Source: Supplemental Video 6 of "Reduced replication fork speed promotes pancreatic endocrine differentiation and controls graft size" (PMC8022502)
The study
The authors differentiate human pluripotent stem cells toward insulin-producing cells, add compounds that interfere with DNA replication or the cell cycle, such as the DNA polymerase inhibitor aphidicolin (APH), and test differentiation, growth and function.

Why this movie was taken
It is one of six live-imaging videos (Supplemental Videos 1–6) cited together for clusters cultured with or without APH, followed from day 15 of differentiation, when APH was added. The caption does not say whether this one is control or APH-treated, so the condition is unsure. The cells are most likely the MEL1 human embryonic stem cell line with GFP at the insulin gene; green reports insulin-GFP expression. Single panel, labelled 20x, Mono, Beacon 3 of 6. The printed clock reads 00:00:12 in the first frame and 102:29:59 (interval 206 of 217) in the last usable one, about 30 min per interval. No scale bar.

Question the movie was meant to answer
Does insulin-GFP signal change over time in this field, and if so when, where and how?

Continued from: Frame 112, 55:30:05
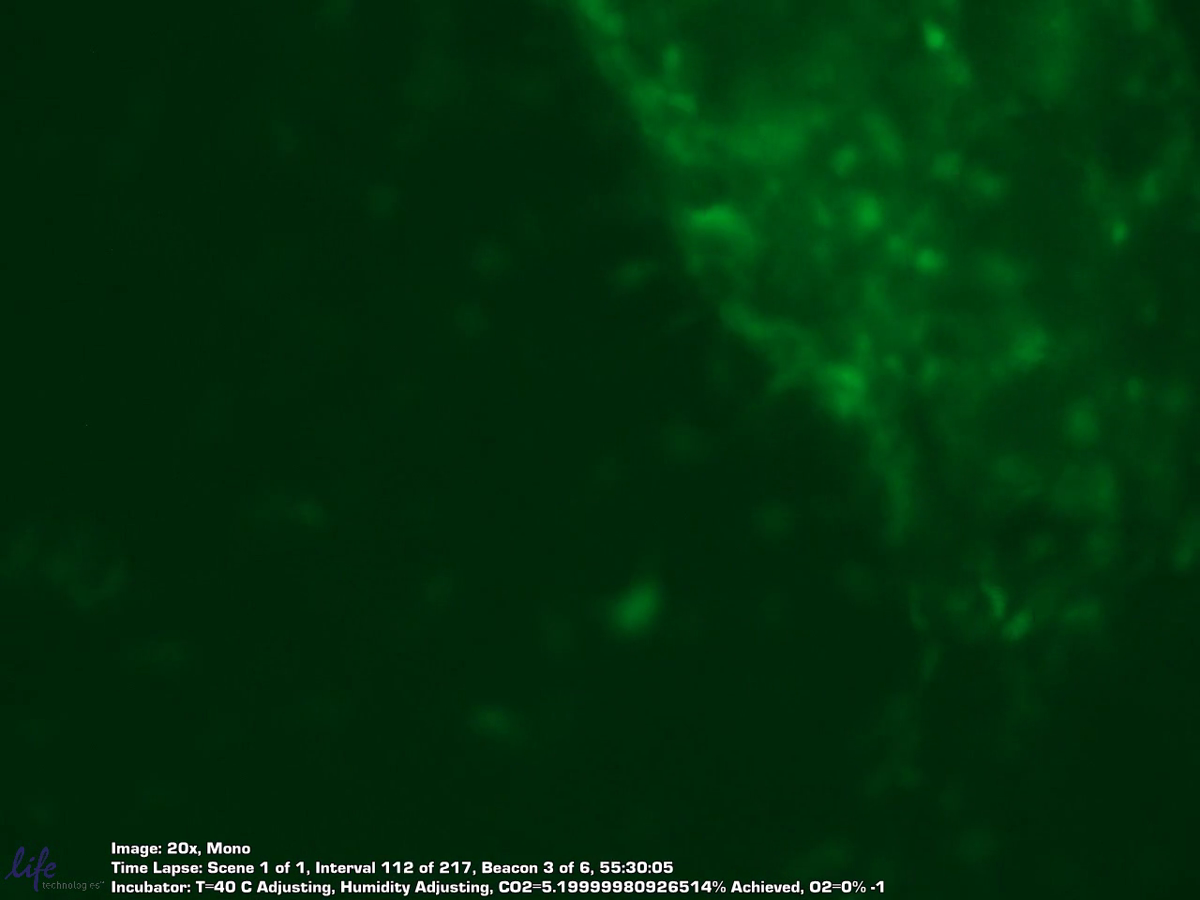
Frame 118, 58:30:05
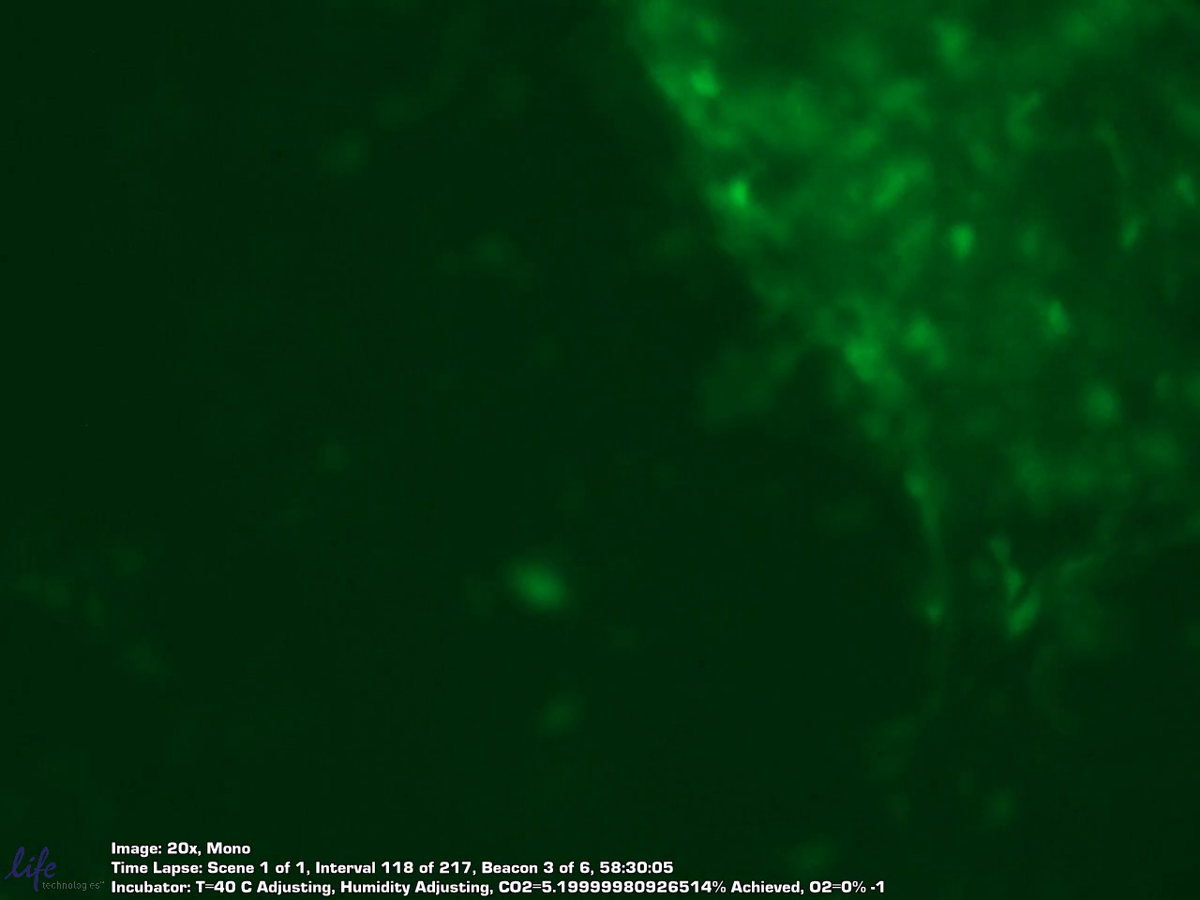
The cluster keeps pulling inward, but part of its lower margin now extends outward. From about 57 h, a faint projection there fans into a broad, ragged patch by 58 h, perhaps a spreading protrusion or weakly labelled cells still attached to the substrate as the edge recedes. The strand joining this margin to the lagging lower cells becomes a thin, continuous thread with bright bulges by 58.5 h, so my reading that its far end was fading now looks wrong; it is probably being stretched under tension.

The flank cell's cap condenses into a compact body by about 57 h and then brightens. An interior neighbour stays sharp and round while the cell beside it blurs, so focus and packing explain these single-cell changes at least as well as new insulin-gene activity. Across the field, summed insulin-GFP still rises slowly, by about 5% in 3 h, despite the shrinking labelled area, so some net accumulation is likely.

The two bodies outside travel in opposite directions, the brighter one outward while repeatedly reshaping and the fainter one inward. Shared drift cannot explain this; active crawling is now likelier.

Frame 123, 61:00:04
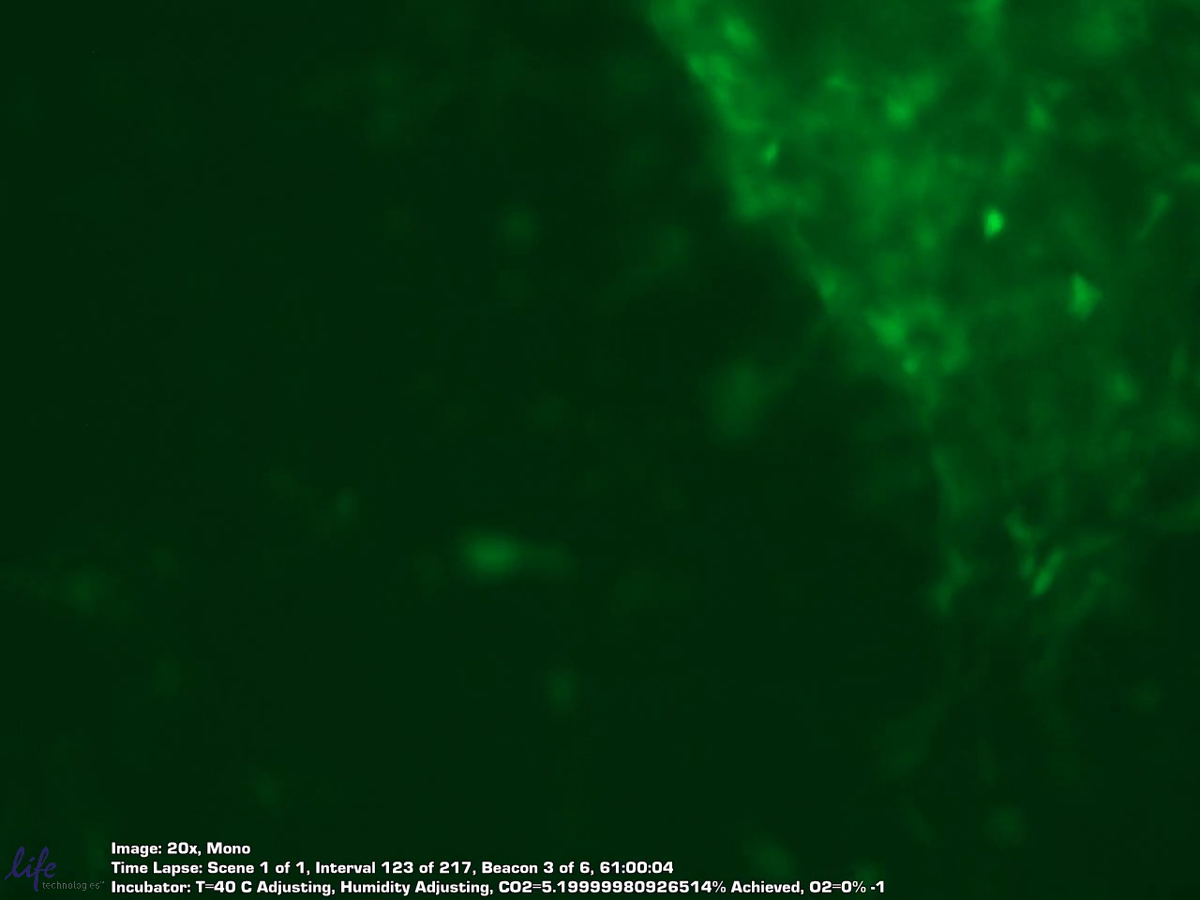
The cluster keeps retracting, and the tension now sorts out which cells stay attached. The broad patch outside the margin holds nearly still while the edge recedes. By 60.5 to 61 h a gap separates them, crossed only by a faint thread, so the patch is more likely weakly labelled cells adhering to the substrate than a spreading protrusion. The lower cells, which used to lag, now shift inward with the rest, as if the stretched strand were pulling them.

The flank cell resolves into two bodies by about 59.5 h, an inner spindle and a rounder border cell. This fits the overlapping neighbours inferred earlier better than division. Near the lower margin, labelled cells form a ring around a dark centre by 60 h, perhaps around a small lumen or insulin-negative cells.

One compact interior cell brightens by about 59.5 h and stays bright, which focus or rounding could explain. The cluster as a whole also gains: summed insulin-GFP rises by several percent in 2.5 h while the labelled area contracts, so production probably still outpaces loss. The bright outside body pauses, then moves outward with a tail behind it, supporting crawling.

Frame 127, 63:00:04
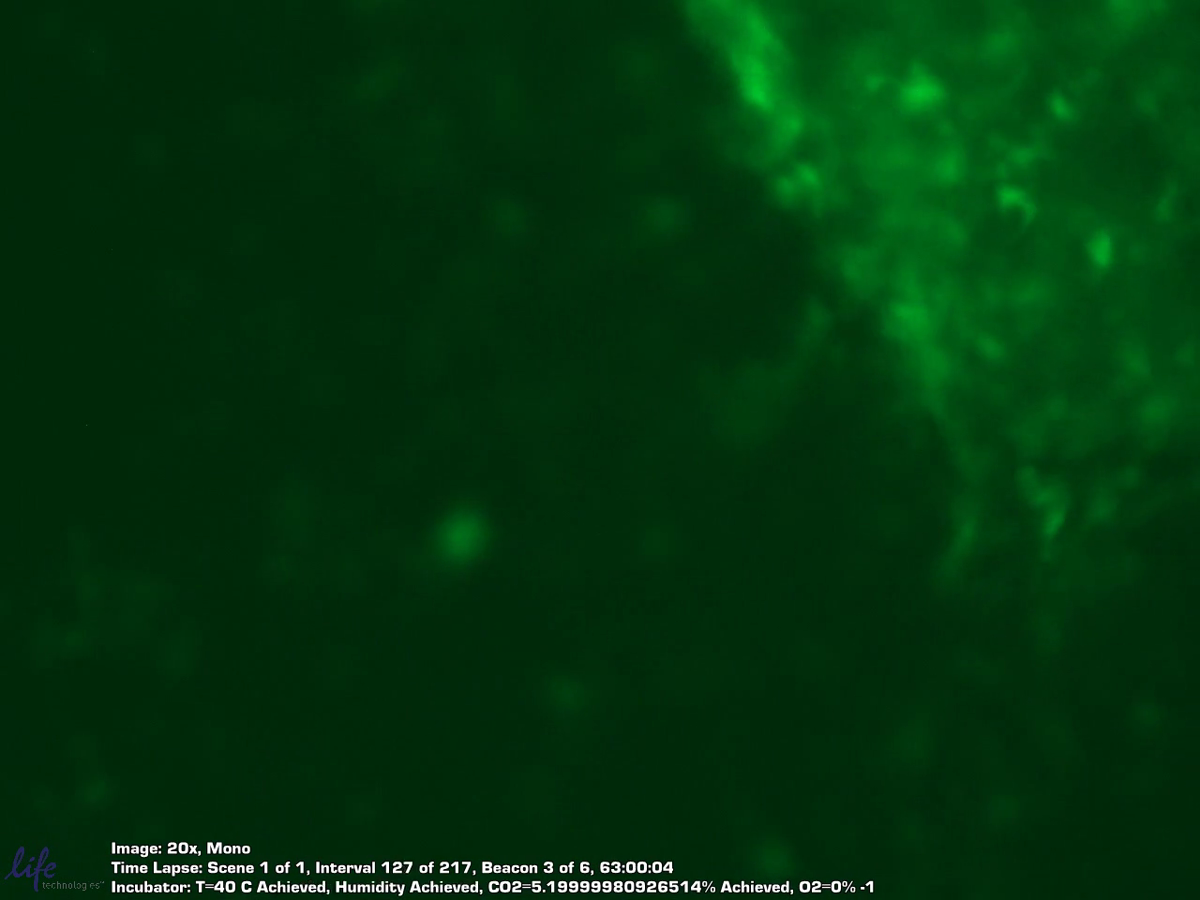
The cluster keeps retracting, and its once-lagging lower cells now travel inward somewhat farther than the interior and upper border, so tension still seems to be transmitted through the tissue and the lower margin is beginning to shorten. The weakly labelled patch outside is drawn into a long streak reaching toward the margin by 61.5 to 62 h, and its inner end thickens close to the edge by 63 h. My earlier reading that the patch was almost detached now looks too strong: it probably still adheres to the substrate while being stretched.

The ring near the lower margin blurs and closes by about 62 h, which favours transient packing or a focal view over a stable lumen. The compact interior cell flattens at 62.5 h, then becomes a crescent by 63 h, perhaps wrapping an unlabelled neighbour; fragmentation is possible.

Insulin-GFP intensifies along the upper border, but crowding could concentrate existing reporter there. The bright outside body withdraws its tail and rounds up by 62.5 to 63 h, as a crawling cell might when loosening its adhesion, though early death or mitotic rounding cannot be excluded.

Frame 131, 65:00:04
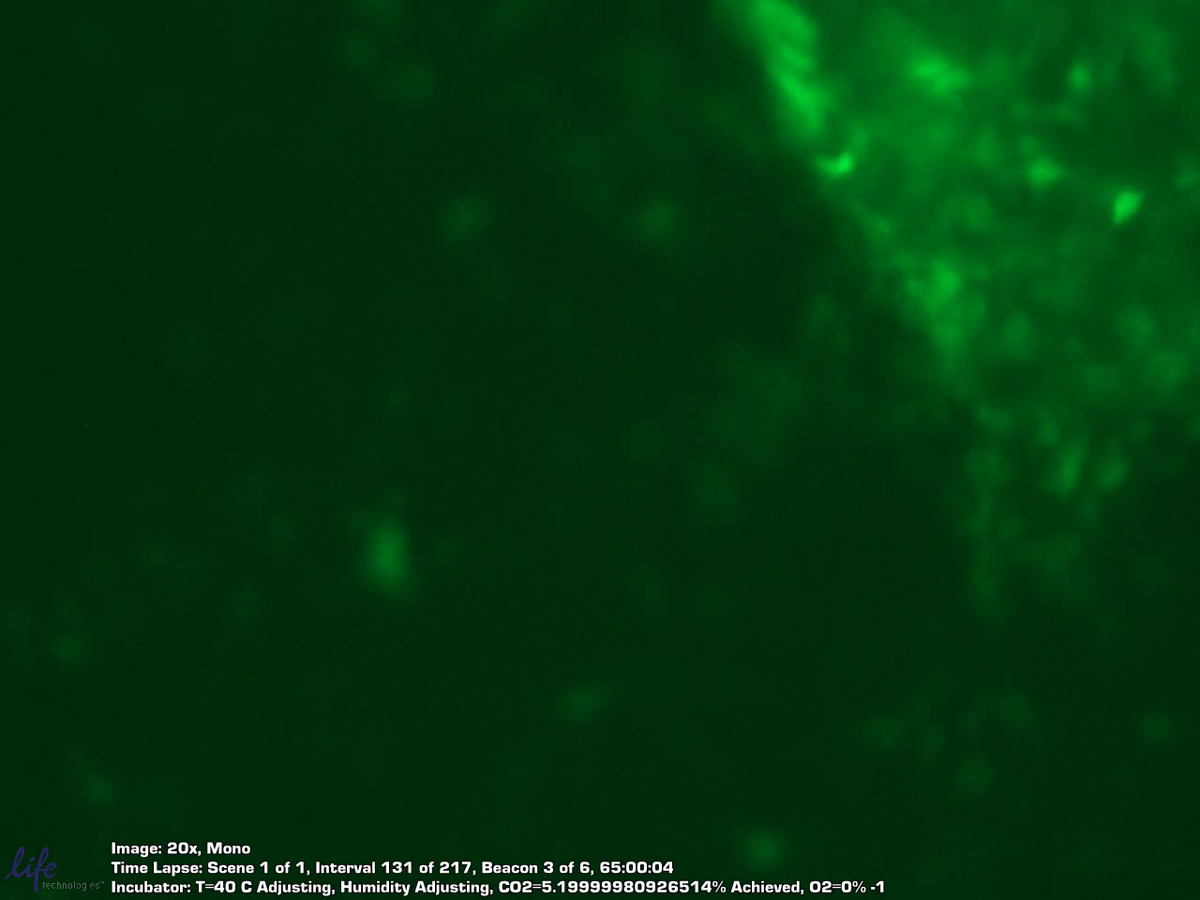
The cluster keeps retracting, and its insulin-expressing cells travel mostly as a block: the upper border, mid-margin, interior and main lower cells all move inward by similar amounts. Several faint bodies outside barely move, so this is tissue movement rather than stage drift. The strand at the lower tip still trails behind, probably held by remaining adhesions. The streak outside fades while its inner end stays put and the edge pulls away, as if its link to the cluster is loosening.

The interior crescent cell branches at 63.5 h, then is compact by 64 h without scattering into pieces, so fragmentation now looks less likely. A border cell sharpens into a bright crescent from about 64 h. For that cell, packing, reshaping and focus could explain the gain, but summed insulin-GFP in the field also edges up by several percent even as tissue is pulled toward the field's edge. Some added reporter is therefore likely.

The rounded outside body elongates again by 64 h, then moves outward with no visible daughters. This favours a crawling cell and weakens my suggestions of death or mitotic rounding.

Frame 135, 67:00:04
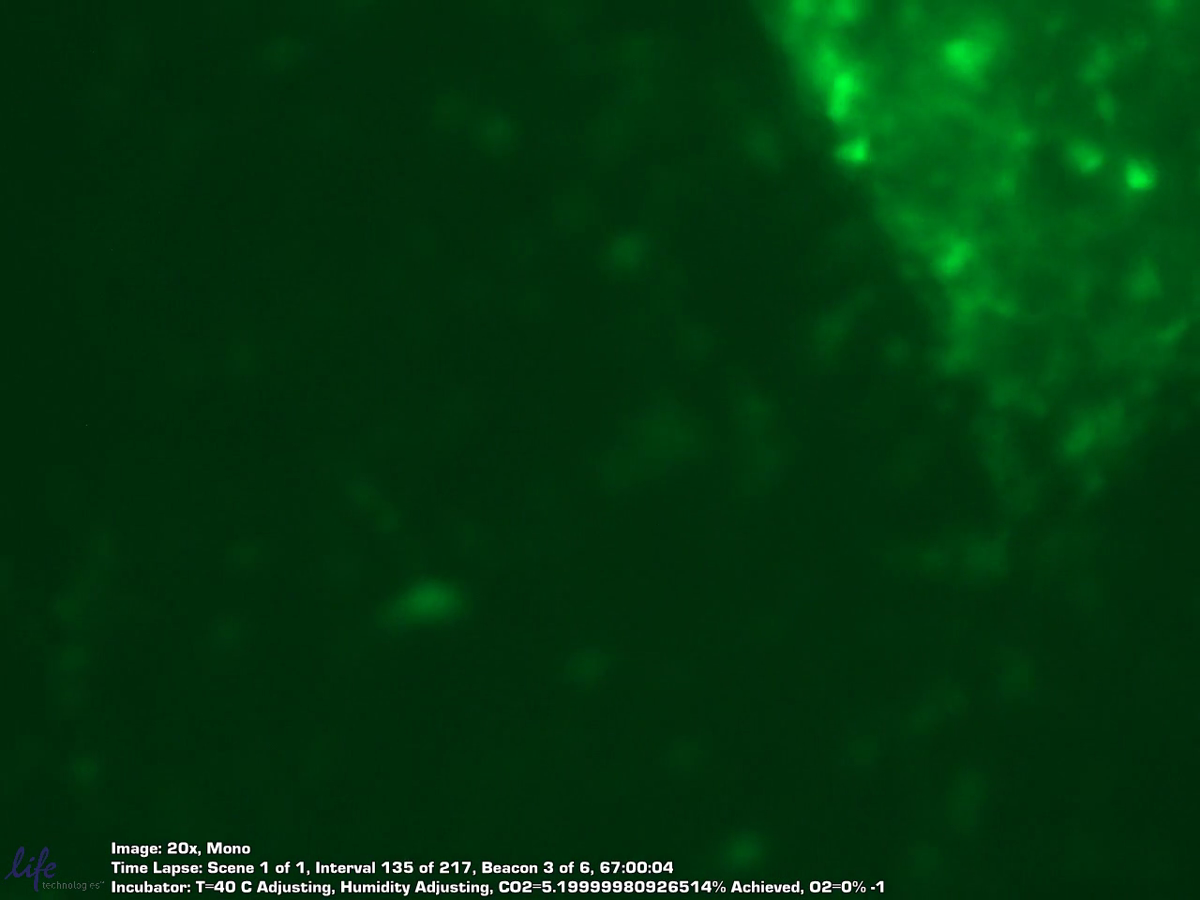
The cluster is still retracting, and its lagging lower tip is now catching up. The interior, mid-margin and lower cells shift inward by similar amounts, while the trailing strand draws up farther and fades at its end. Faint signal remains just beyond it at 67 h. The tip has probably let go of some adhesions and recoiled, perhaps leaving weakly labelled cells behind. A faint elongated body beside the mid-margin likewise stays nearly in place as the edge recedes.

The crescent-shaped border cell becomes compact by about 66 to 66.5 h, and the upper border and an interior cell resolve into bright, discrete bodies. This could mean some cells hold more insulin-GFP, but sharper outlines and closer packing make focus and rounding equally plausible. Two compact interior cells draw closer without merging, consistent with local rearrangement.

The bright outside body alternates between compact and elongated, and has moved partly back toward the cluster's side by 67 h. The reversal still fits crawling, but not persistent outward migration.

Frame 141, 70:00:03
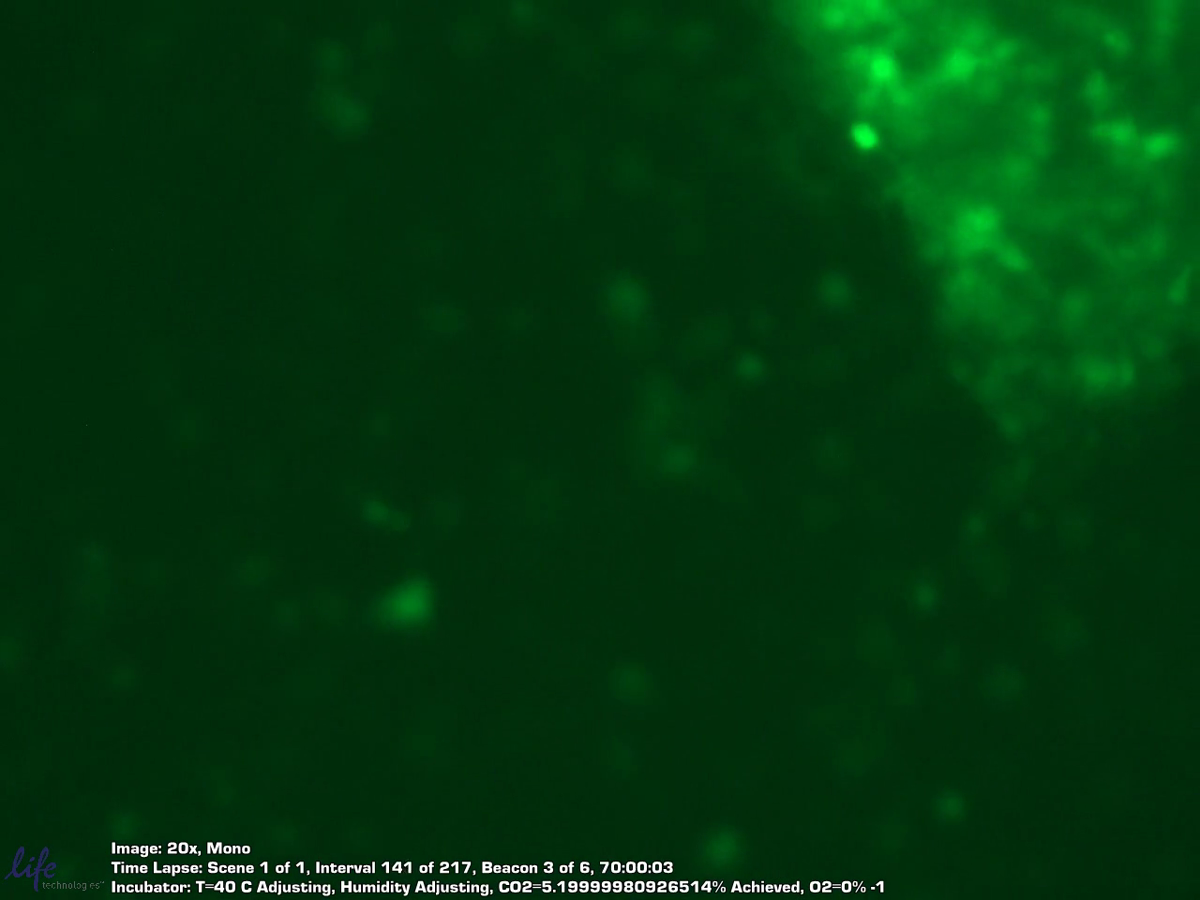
The cluster is still retracting, but the lower tip now moves fastest, so the tissue is shortening along its lower margin rather than travelling as a block. The tip's labelled cells draw in steadily, somewhat farther than the mid-margin and nearly twice as far as the upper border, which still advances. The trailing strand fades by about 69 h, leaving a shorter, blunter end and a few faint bodies beyond it, probably after adhesions let go under contraction.

Outside, the elongated body beside the mid-margin is compact by 68.5 h, and several others become more distinct. They may be stranded cells rounding as they lose grip or die, though focus could contribute.

One upper-border cell becomes a compact, bright body, and the mid-margin patch broadens as its neighbours crowd in. The cluster grows brighter per area while the field's summed insulin-GFP is level, so packing and rounding explain this at least as well as new insulin-gene activity. The two interior cells lengthen and nearly meet.

The bright outside body reshapes repeatedly and loops back near its starting place, so it explores locally without persistent direction.

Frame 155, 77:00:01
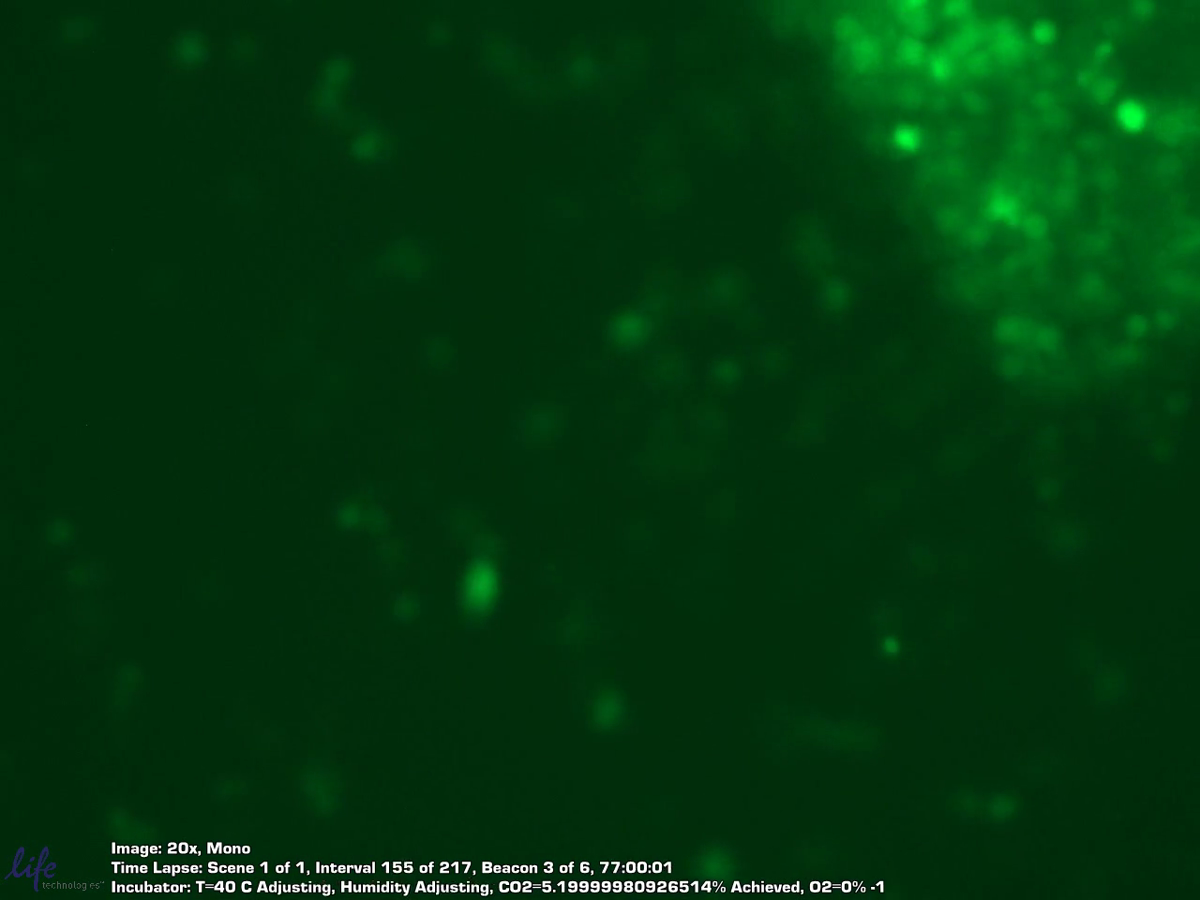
The cluster compacts more slowly, at roughly half its earlier pace, as its insulin-expressing cells resolve from a smeared network into separate, rounded units. The upper-border and mid-margin cells still shift inward and the lower edge draws back. Insulin-GFP has stopped accumulating: the field's summed signal is level until about 73 h, then falls by about a tenth by 77 h. The fall coincides with the granular, rounded texture that appears from about 74 h, so early loss of cells or of their GFP is plausible, although labelled tissue leaving the field could contribute.

Two interior cells overlap as one elongated profile by about 72 to 73 h, then part by 74 h into a dimmer body and a bright one that rounds up and brightens by 76 to 77 h. More reporter is possible, but rounding and focus also concentrate signal. Separation of neighbours fits better than division, since both were visible beforehand.

Faint bodies still trail beyond the lower tip. Farther out, one becomes small, bright and compact by 77 h, perhaps a stranded cell rounding up or dying. The bright outside body moves gradually toward the cluster's side while reshaping, showing more directional movement than its earlier looping.

